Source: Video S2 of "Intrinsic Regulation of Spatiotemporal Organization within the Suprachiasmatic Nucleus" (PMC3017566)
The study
The authors culture slices of the SCN, the brain's central circadian pacemaker, from adult PERIOD2::luciferase knock-in mice. They image bioluminescence for days and map clock-protein signal across the tissue in slices cut in different planes.

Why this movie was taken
Most slices in the study are coronal. This one is cut horizontally (200 µm in the methods), so that rostral and caudal SCN lie in the same slice. It is a single greyscale view; brightness reports light from the PER2::LUC fusion protein with luciferin in the medium. The paper calls a thin bridge-like structure at the rostral-most pole the "rostrum"; the rest is the "SCN proper". No orientation, clock or scale bar is printed. Culture was at 37°C with a 10× objective. The caption says a 5-day experiment; image series were processed to 30 min per image, but the interval is not stated for this file. Whether the mouse came from a light-dark cycle or constant darkness is not stated.

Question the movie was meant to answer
How does PER2::LUC signal vary over time and place across a horizontal SCN slice?

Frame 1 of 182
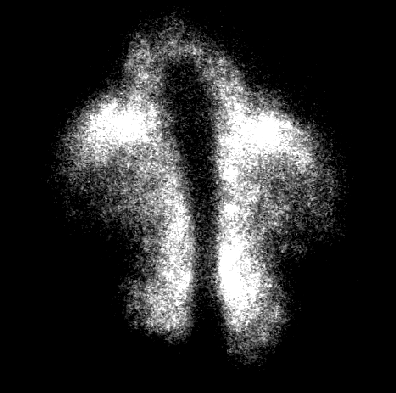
The SCN is a pair of nuclei of coupled neuronal clocks. In each cell CLOCK and BMAL1 drive *Per* and *Cry* transcription, and the PER and CRY proteins accumulate, repress their own genes and are degraded, taking about a day. Synaptic and peptide signals, notably VIP, hold the cells in a stable phase relationship, though not necessarily all at the same phase. Light here reports PER2::LUC fusion protein, so local brightness reflects both how much PER2 each cell holds and how many expressing cells lie there. The horizontal cut keeps the rostral-caudal axis in one slice, so the experiment can test whether regions along it cycle together or in sequence.

The two nuclei flank a dark midline gap, probably the third ventricle, and a thin arch joins them at one end. That arch fits the rostrum, which would make this the rostral end. PER2 is already abundant in much of the SCN proper, strongest in a broad patch on each side behind the arch and in strips along the midline that extend caudally. The rostrum and the lateral tissue behind the patches are dimmer. They could be at a different phase or simply hold fewer or weaker-expressing cells; one frame cannot separate these, and display saturation hides differences within the brightest areas.

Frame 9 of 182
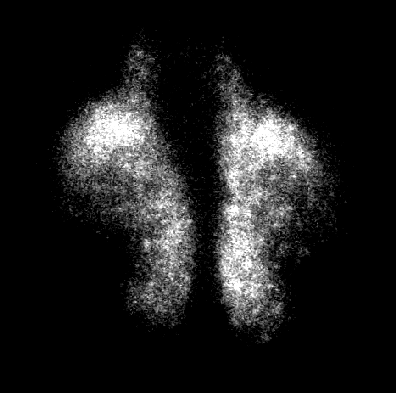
The SCN crests and enters the falling phase of its PER2 cycle, but regions do not turn over together. Total PER2 still rises slightly for the first two steps. The rostrum leads: its midline arch falls from the very first frame and is essentially gone by the end, while its two limbs persist faintly. The caudal tips of the strips also fall from the start, to about a third to a half of their initial signal. The middle of the strips crests around frame 3, and the rostral patches stay bright longest, although saturation may hide the start of their decline. The tissue behind the patches runs against the rostrum: it gains about 40-50% up to frames 4-5, then falls back to near its starting level, so its similar first and last brightness hides a later crest. Rising there while the arch is falling argues against a uniform loss of light from luciferin depletion, and suggests the rostrum was already past its peak. In the brighter caudal strip, signal drops earlier along the ventricular edge than laterally, so phase probably differs mediolaterally too.

In the fading cells, PER2 breakdown must now outpace synthesis, probably because PER–CRY repression has cut *Per2* transcription and phosphorylated PER2 goes to the proteasome. At 30 min per image, this is about 4 hours. Only a later rise can show whether the rostrum truly leads.

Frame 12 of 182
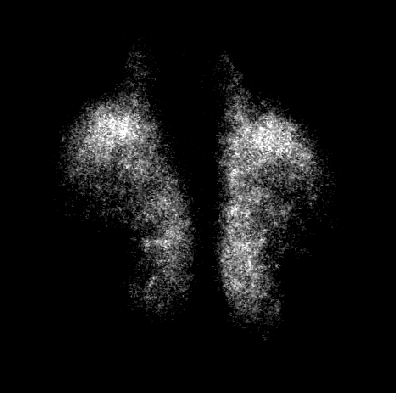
The PER2 decline has now spread to the whole slice. The rostral patches, the last to hold out, lose most of their saturated core, so their cells have also passed their peak, and they remain the brightest tissue because they started falling later, hold more PER2, or both. The midline strips keep dimming along their length, the rostral limbs are nearly dark, and the tissue behind the patches loses about half its signal, thinning first at its lateral and caudal edges.

The loss is gradual, as expected if clearance of existing PER2 outpaces new synthesis in most cells. At 30 min per image this is about 1.5 hours, plausible for a protein whose half-life in SCN slices is about 2 hours once translation is blocked [PMC4963210]. With every region falling together, this interval alone cannot exclude fading luciferin or exaggerated loss in the dimmest areas from the display floor; the earlier regional differences remain the better evidence for staggered phases. The strip that began brighter stays brighter than its partner, perhaps reflecting more expressing cells in the cut rather than phase.

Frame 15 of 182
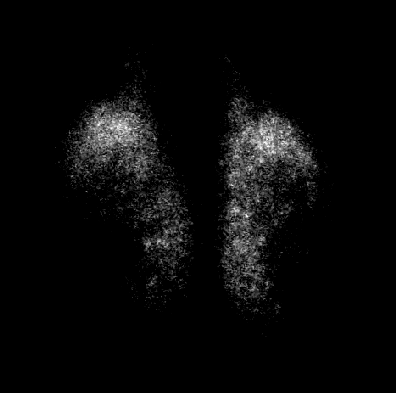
The slice moves deeper into its shared PER2 decline, with clearance still outpacing synthesis everywhere and no region yet rising. The rostral patches have lost most of their saturated cores, so their fall now reads more directly. They remain the brightest tissue, each narrowing to a band along its rostral and lateral rim, while the tissue behind sinks close to the display floor. The rostral limbs are down to scattered signal, and the strips dim steadily and fade most visibly at their caudal tips.

The fall is smooth, as expected of many coupled cells lowering PER2 together. As the strips dim, small brighter spots stay in place within them, probably cells or clusters with more PER2 or a slightly later phase. Dim regions reach the floor first even if all tissue falls by the same fraction, so the shrinking outline alone does not show a phase wave. The rostrum, darkest first, gives the next test: if it truly leads, it should brighten before the SCN proper.

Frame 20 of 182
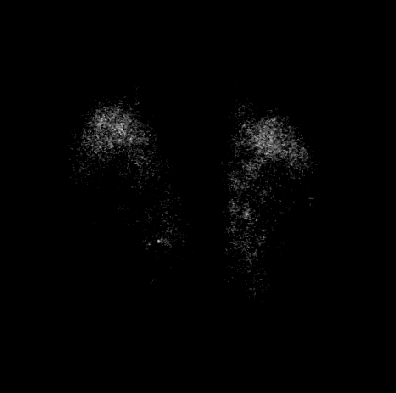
The SCN is approaching the trough of its PER2 cycle, with clearance still exceeding synthesis in every region that remains visible. The dimmer midline strip has almost vanished. Its brighter partner has thinned to patchy signal, most depleted at the caudal end, and the rostral limbs are essentially dark. The rostral patches also dim steadily, but they now hold most of the remaining light, concentrated in their cores as the lateral flanks fade. That growing contrast fits a later phase in the patches, although a higher peak or the display floor could produce the same pattern.

Small clusters within both strips outlast their surroundings without moving, which supports local groups of cells with more PER2 or a later phase. One of them, in the dimmer strip, holds a compact point that is brightest in the last frame but sits at the same place in most earlier frames of this interval, so it probably marks a strongly expressing cell rather than a stray detector event.

Over about 2.5 hours at 30 min per image, the rostrum has not brightened. Its cells probably remain in the repressed phase, so its proposed lead is still untested.

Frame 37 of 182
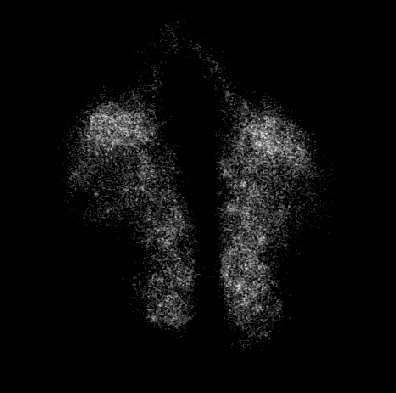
The SCN has passed its PER2 trough and begun a new cycle. PER2 falls a little further, bottoms out about a third of the way through the interval, then climbs faster and faster in both nuclei. Synthesis now exceeds clearance, presumably because PER–CRY repression has lifted and CLOCK–BMAL1 is driving *Per2* again. Recovery without added substrate rules out luciferin exhaustion as the main cause of the earlier fall.

The caudal ends of both strips, nearly dark at the trough, rise steeply and now rival the middle of the strips. The rostral patches never went dark and gain proportionately less, which fits a later phase or a higher baseline. One small spot at the lateral edge of the brighter strip stands out early in the recovery and stays put, probably a cell or cluster rising ahead of its neighbours.

The rostrum reappears only after the SCN proper is visibly rising, so the predicted early brightening is not seen. Its start may lie below the display floor, leaving its lead unconfirmed.

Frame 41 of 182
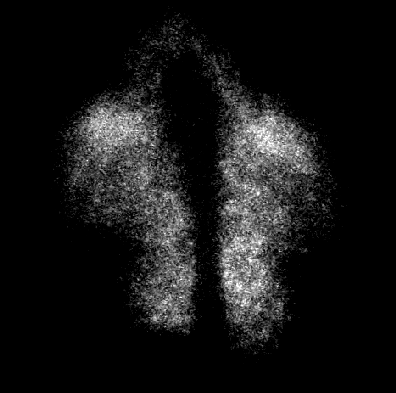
PER2 is accumulating throughout the slice, with synthesis outpacing clearance in every region over about 2 hours at 30 min per image. The steady climb fits PER2 translated from rising *Per2* mRNA before PER-CRY repression becomes strong enough to stop the rise.

The brighter midline strip gains most. Its caudal half now equals the rostral patch of its own nucleus, and its separate bright clusters merge as neighbouring cells fill in. The dimmer strip nearly doubles too but stays below its patch. The patches gain a smaller fraction of their signal, about 45-60% against 80-90% in the strips, which ends their overwhelming dominance at the trough. Much of that difference comes from the light the patches kept through the trough: counted from that baseline, patches and strips grow by similar factors. This interval therefore does not by itself show that the patches run later, although their late fading still suggests it.

The rostrum joins the rise, its sparse signal becoming a nearly continuous arch with broader limbs, and the tissue behind the patches fills in too. Both remain dim, and the display floor exaggerates gains from near darkness, so onset order is unreliable here. When each region peaks will be a better test of the rostrum's lead.

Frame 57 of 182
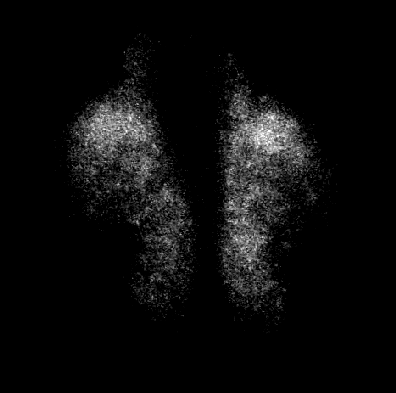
The SCN completes its second PER2 peak and turns down again, with regions cresting in sequence. The midline arch of the rostrum gains little more and starts fading while the rostral patches are still brightening or at their crest, then vanishes, leaving faint limbs. Because it turns over first, this supports the rostrum's lead better than its ambiguous onset did.

The strips peak about a third of the way through, then dim first at their caudal ends and along the ventricle, with signal lasting longest in the middle of the brighter strip. The patches crest at about the same time or slightly later and keep most of the remaining light, supporting their later phase. Clearance presumably exceeds synthesis again as PER–CRY repression returns, reached at different times by coupled regions.

The arch repeats its earlier fade after about 45 frames. At 30 min per image, that is 22–23 hours, consistent with a circadian cycle and this frame interval.

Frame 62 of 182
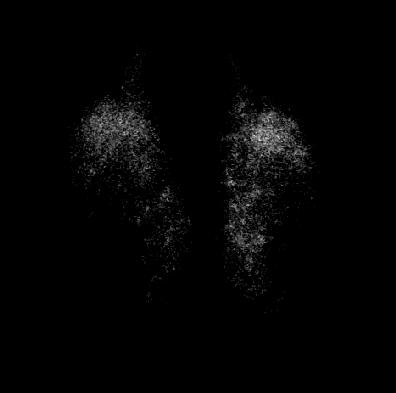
The SCN is well into its second PER2 fall, with clearance outpacing synthesis throughout and no region turning back up over about 2.5 hours at 30 min per image. The regions again go dark in the earlier order: the rostral limbs thin to a few specks, the dimmer strip nearly disappears, and the brighter strip loses its caudal end well before its middle. The rostral patches decline more slowly relative to their starting level and hold most of the remaining light. A second fall with the same layout suggests a stable phase relationship, presumably maintained by intercellular coupling, rather than a one-time effect of slicing. Higher PER2 in the patches could still add to their persistence, since dim tissue reaches the display floor first.

As neighbouring cells fade, small clusters stand out again in the brighter strip, including some along the ventricular edge, and stay put. These are probably local groups with more PER2 or a slightly later phase, so the fall is not uniform even within one region.

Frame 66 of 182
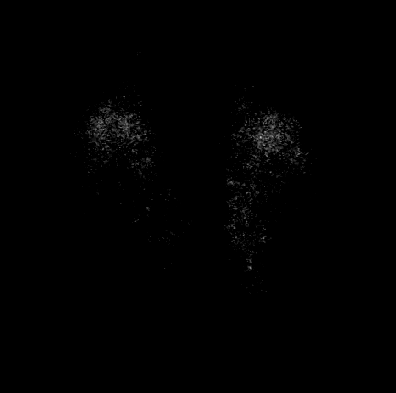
The SCN nears its second PER2 trough, with clearance still outpacing synthesis and no region turning up over about 2 hours at 30 min per image. The dimmer strip shrinks to a few specks and the rostral limbs go essentially dark. The brighter strip thins to sparse signal, while the rostral patches contract toward their cores and hold most of the remaining light. The layout repeats the one 46 frames earlier, about 23 hours, though at roughly half that light, so PER2 is sinking lower than in the first fall. The tissue thus returns to a similar stage about a day later with the same regional order on the way down. That strengthens the case for stable phase relationships, although the display floor still exaggerates the loss in dim regions.

Within the brighter strip, a cluster on the ventricular edge and a small spot near the caudal end outlast their neighbours without moving. They are probably cells or small groups with more PER2 or a later phase; the caudal one shows that even an early-fading region is not uniform.

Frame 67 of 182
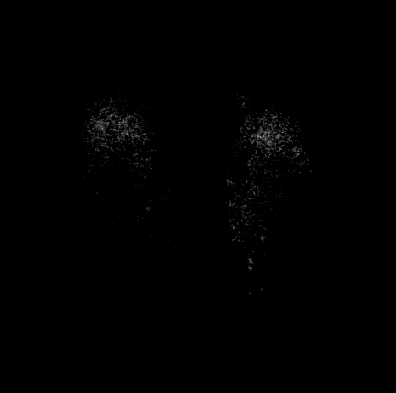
The SCN is still falling toward its second PER2 trough in this single step (about 30 min at the assumed interval). Each nucleus loses about a fifth to a quarter of its light, the same fractional loss as in the neighbouring steps, so clearance still clearly exceeds synthesis even though the absolute change is small because little PER2 is left. Nothing suggests that PER–CRY repression has yet begun to lift: no region is rising.

The remaining PER2 keeps the same layout: most is in the patch cores, with less along the brighter strip and only specks in its partner. The clusters at the ventricular edge and near the caudal end persist in place, so they are probably real groups of cells rather than detector noise. Sparse signal also persists just rostromedial to the patch on the brighter side, possibly at the base of the rostral limb. The rostrum's midline arch stays dark, with no sign of an early restart above the display floor.

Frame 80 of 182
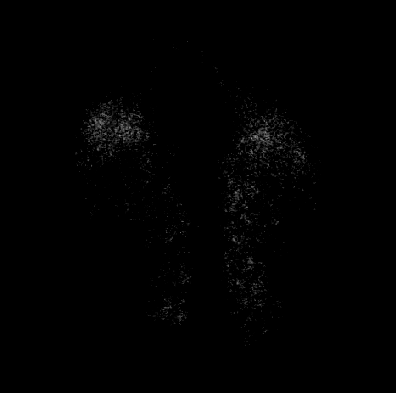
The SCN passes its second PER2 trough and starts a third cycle. Clearance still exceeds synthesis until about midway, when only the dimmed patches and sparse strip signal remain. Synthesis then wins and the rise accelerates, presumably as PER–CRY repression lifts. This trough comes about 47 frames after the first, roughly 23.5 hours at 30 min per image.

The caudal ends of both strips return strongly, and the dimmer strip's caudal tip fills in ahead of its middle. The patches are about as bright as at the start of the interval, yet the strips now hold much more PER2 than they did then. A fixed difference in expression level would not give that mismatch, so it is better evidence that the strips run ahead of the patches.

The rostrum returns only as scattered specks along its limbs and arch, after the strips. It was dark at the earlier matching patch level, which weakly fits a lead over the patches, but it shows no early restart ahead of the strips.

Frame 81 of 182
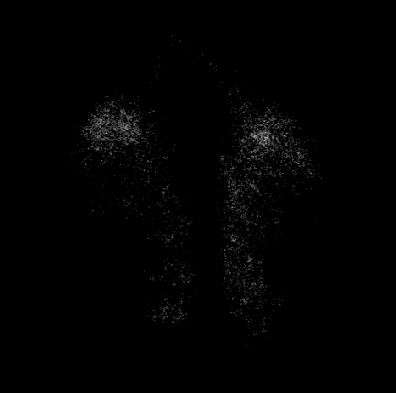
The SCN continues its third rise, with PER2 synthesis ahead of clearance in both nuclei. In this single step (about 30 min at the assumed interval), the nucleus with the brighter strip gains about half again: its patch core strengthens, and signal fills in between the patch and the upper strip and along the strip itself. The other nucleus gains nearly as much in proportion, about 40%, through its patch and the length of its dimmer strip, including the caudal tip. Many cells each adding a little PER2 would give this diffuse gain, and its similar size on both sides fits two nuclei cycling together.

The cluster on the ventricular edge of the brighter strip stays in place while the fine specks around it reshuffle, so it is probably a real group of cells, and most single specks are photon noise. The rostrum still shows only scattered specks along its arch and limbs, perhaps a few more near one limb's base. This step is too short and the rostrum too dim to test its phase against the strips or patches.

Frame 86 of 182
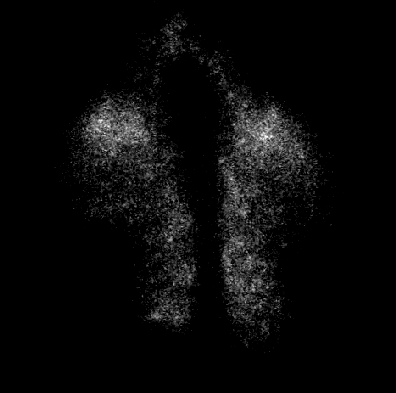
Net PER2 accumulation is now strong across the whole slice, with synthesis well ahead of clearance over about 2.5 hours at 30 min per image. The gain is smooth and diffuse, as expected if many coupled neurons add protein together while PER-CRY repression is still weak.

The dimmer strip's middle catches up with its early caudal tip, filling in around a cluster that stays put. In the brighter strip, the rostral half becomes strongest along the ventricular edge, the side that dimmed first in the first fall, so those cells probably run ahead of more lateral ones. The tissue behind the patches fills in, and the patch cores keep climbing.

The rostrum goes from specks to a nearly continuous arch, with its midline apex filling in early and densely. It reached a similar state about 45 frames ago, supporting a near-daily cycle. It still rises from the display floor after the strips, so its lead must be judged from its coming peak.

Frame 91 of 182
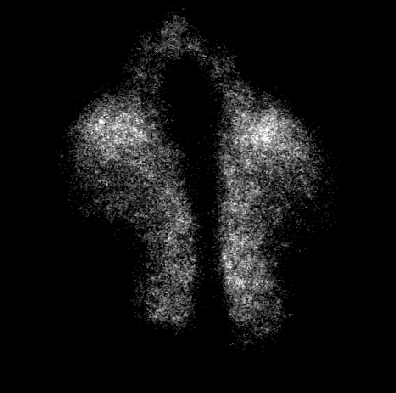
PER2 synthesis still outpaces clearance in every region, and over these roughly 2.5 hours (at 30 min per image) no region clearly peaks or turns down. The gain is smooth and joins neighbouring areas. PER2 fills the gaps between patches and strips, so each nucleus now glows almost continuously from rostrum to caudal end. In the rostral half of the brighter strip, lateral cells catch up with the ventricular edge, which fits a small phase lag rather than permanently weaker expression.

The rostrum's limbs thicken from sparse signal into broad bands that link the arch to both patches. The limb that was nearly empty gains most in proportion, while the midline apex more than doubles and adds about as much light as either limb. The apex is therefore still accumulating PER2 and has not crested yet, and this rise gives no sign that it leads. The patches keep climbing, with their cores beginning to saturate. A cluster midway along the dimmer strip and another toward the caudal end of the brighter strip stay put as their surroundings fill, supporting stable local groups of cells.

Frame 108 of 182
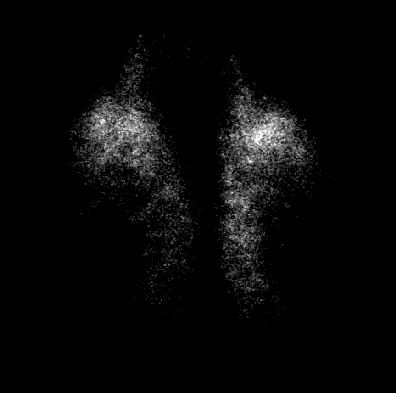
The SCN completes its third PER2 peak and turns down, again region by region. The rostrum's midline apex gains little and is already fading while the patches approach their crest about halfway through. It is almost dark by the end, when the limbs still carry faint signal. This is the third time the apex has faded early, roughly a day after the last, so its phase lead over the patches looks stable.

The caudal tips also turn down early, the dimmer strip's first. In the brighter strip, the strongest signal moves from the caudal half to the middle and then toward the patch. No tissue moves, so this is a caudal-to-rostral sequence of peaks, probably coupled cells with graded phases reaching PER–CRY repression in turn. Peak PER2 thus converges on the patches from both ends.

The patches fall last and hold most of the remaining PER2, while the tissue behind them empties. The dimmer strip's faster disappearance may partly reflect its lower peak.

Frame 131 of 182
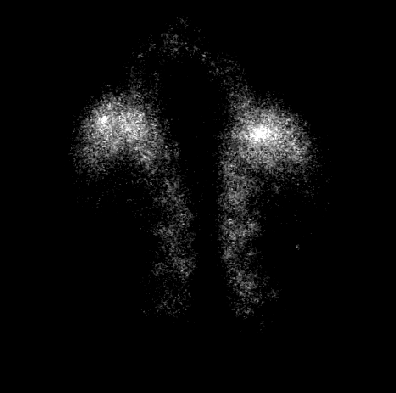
The SCN passes its third PER2 trough about halfway through this interval and begins a fourth cycle. Clearance outpaces synthesis until both strips are sparse, then accumulation accelerates, presumably as PER-CRY repression lifts. This trough falls about 46 frames after the last, or 23 hours at 30 min per image. It is much shallower than the last one in the rostral patches, which keep roughly half of their crest signal where before they kept only a few per cent, while the caudal strips still go dark. Patch cells may be oscillating less deeply or drifting apart in phase; the summed light cannot separate these.

Comparing the fall at the start with the rise at the end reveals phase differences. In the rostrum, the limbs then held PER2 while the apex was nearly dark; now the apex glows and one limb is dimmer than before. The apex therefore probably leads the limbs too. The caudal dimmer strip, slightly stronger laterally on the way down, refills along the ventricle first, supporting a medial lead. Both caudal tips exceed their starting level.

The patches recover promptly and exceed their starting level, whereas the middle of the brighter strip does not. Thus the earlier claim that the strips lead the patches is better supported for the caudal ends than for whole strips. A small cluster in the dimmer strip persists through the trough, probably cells with more PER2 or a later phase.

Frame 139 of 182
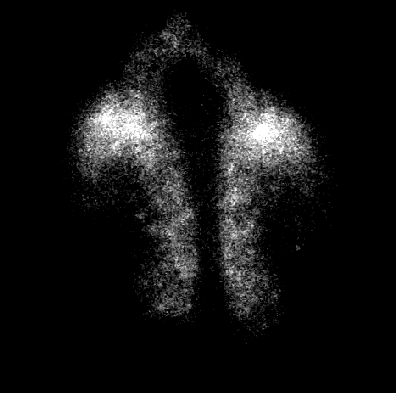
PER2 accumulates throughout the slice as the fourth cycle rises, with synthesis ahead of clearance in every region over about 4 hours at 30 min per image. No region clearly turns down. The total climbs at an almost constant rate to the end of the interval, so no slice-wide crest is in sight yet, although saturation hides some of the gain in the patch cores.

The dimmer strip changes most. Its caudal half broadens laterally from the ventricular side and now rivals its partner, so its cells are not permanently weak expressers. That fits lateral cells lagging medial ones, but a sparse lateral edge would also cross the display floor later. The tissue behind the patches barely joins in: it reaches only about a tenth of the light it held at a similar stage two cycles earlier, so its rhythm or its reporter signal has weakened sharply.

In the rostrum, the apex brightens first and the limbs then thicken into a continuous arch, which supports the apex leading the limbs. An isolated spot lateral to the brighter strip stays put and roughly doubles as the tissue rises, so it is probably an outlying PER2-expressing cell or cluster rather than a fixed detector artefact.

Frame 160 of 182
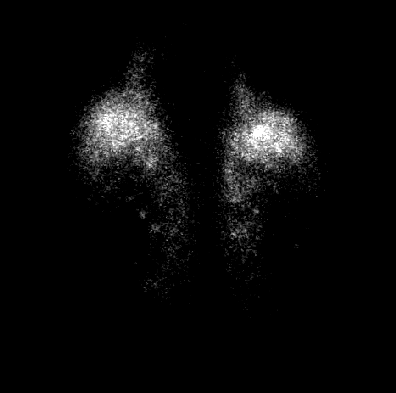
The SCN completes its fourth PER2 peak and turns down over about 10.5 hours at 30 min per image. The rostrum's apex is already fading while the patches approach or hold their crest, and it is nearly gone about two-thirds of the way through. That is roughly 48 frames, or 24 hours, after its previous disappearance, so its early phase persists. The strips crest early, then empty from their caudal ends, leaving PER2 longest near the patches. Clearance presumably overtakes synthesis in the same graded order as PER–CRY repression returns, with coupling probably preserving the phase differences.

The limbs outlast the apex, further supporting its lead within the rostrum. This time the dimmer strip's caudal tip fades about as late as its partner's, so its earlier lead may have reflected a lower peak.

Small clusters on the lateral edges of both strips stand out late in the fall, probably later-phase cells. The isolated lateral spot dims with the tissue, favouring a PER2-expressing cell or cluster over a fixed detector artefact.

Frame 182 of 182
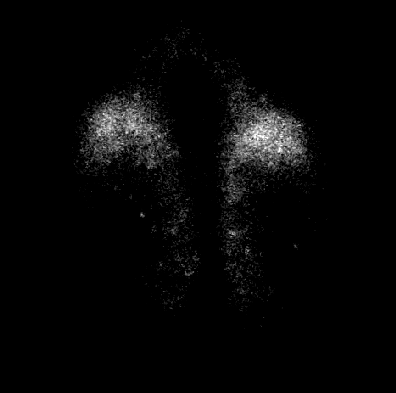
The SCN passes its fourth PER2 trough and starts a fifth rise over about 11 hours at 30 min per image, with regions turning in sequence. The strips bottom out about midway. Both then refill, including their caudal ends and, in the dimmer strip, the ventricular edge, while the patches fall for the first half and then stay near their minimum. That minimum is still half or more of the patches' last crest, so their rhythm remains shallow while the caudal strips go dark and recover.

The rostrum's apex returns as specks, then a sparse arch, before the patches clearly recover. This is the best evidence yet from a rise that it leads them, although not that it leads the strips. One limb, bright at first with the apex dark, is now the dimmer, so limbs lag apex. PER–CRY repression presumably lifts region by region, with coupling preserving the order across four troughs roughly a day apart.

The isolated spot beside the brighter strip nearly vanishes around the trough and returns by the end, so it cycles with the tissue and is probably a PER2-expressing cell or cluster. The lateral spot beside the dimmer strip dims only to about half and shows no clear rise; it was dark at the two previous troughs, so a fixed detector defect is unlikely, and it is probably a late or weakly rhythmic cell.

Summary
The SCN keeps daily time through coupled neurons. In each, CLOCK–BMAL1 drives *Per* and *Cry*, whose proteins repress their own genes and are cleared. PER2::LUC reports the PER2 part of this loop; the transcriptional steps are known from other work.

Total PER2 starts just before a crest (frame 3), peaks again at frames 47, 95–96 and 143–144, and reaches troughs near 26, 73, 119 and 174. At 30 min per image the last three crests are 48 frames, or 24 h, apart. The paper's coronal movie, labelled 30 min per frame, shows the same spacing, which supports this interval; 182 frames then cover about 91 h, so the file probably omits part of the 5 days.

Every cycle turns over region by region: the rostrum's apex and caudal strip tips crest and fade first, the rostral patches and at least one limb last. PER2 returns without added substrate, so luciferin exhaustion did not cause the falls. Coupling probably maintains the order.

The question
PER2::LUC rises and falls roughly daily throughout the slice, but not at one phase. In the second, third and fourth cycles the apex crests at frames 43, 93 and 140, about 5 frames (2.5 h) before the patches each time. The caudal tips crest at nearly the same time as the apex, about 2.3 h before the patches. The middle of the strips comes 0.5–1.5 h before the patches. So the apex leads the patches and most of the strips, but not the caudal tips. Within the caudal dimmer strip, medial cells lead lateral ones.

The lead is clear at the crest and fall. On rises the apex often reappears after the strips, probably because the display floor hides dim signal. Clipping of the patch cores could bias their crest times slightly. Anatomical orientation is inferred from the arch.

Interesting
1. PER2 crests converge on the patches from both ends. The apex's lead is constant over three cycles, and the tips' lead does not grow steadily, which fits phases locked by coupling better than regions free-running at different periods. Rat horizontal slices also show caudal-to-rostral and medial-to-lateral waves, with shorter-period cells caudally and medially [PMC9578605]. I am confident of the order, less of the cause. Blocking VIP signalling or separating the regions would test it.

2. The rhythm changes differently by region. Patch troughs fall to about 3–4% of the preceding crest at frame 73 but only to about 40–60% at frames 119 and 174, while patch crests stay high. Caudal strips keep deep troughs, but their crests drop to about half or less between the second and fourth cycles, and tissue behind the patches almost loses its signal. In the coronal movie too, the rostral slice keeps a raised trough while the central and caudal ones do not. Patch cells may cycle less deeply or lose synchrony; caudal cells may express less or die. Confidence is high for the change, low for the cause. Single-cell amplitude and phase fits would separate these.

3. Two spots lateral to the strips behave as cells. One cycles with the tissue; the other was dark at the second and third troughs but only half-dims at the fourth. Fixed detector defects are unlikely. Staining for PER2 and neuropeptides would identify them.

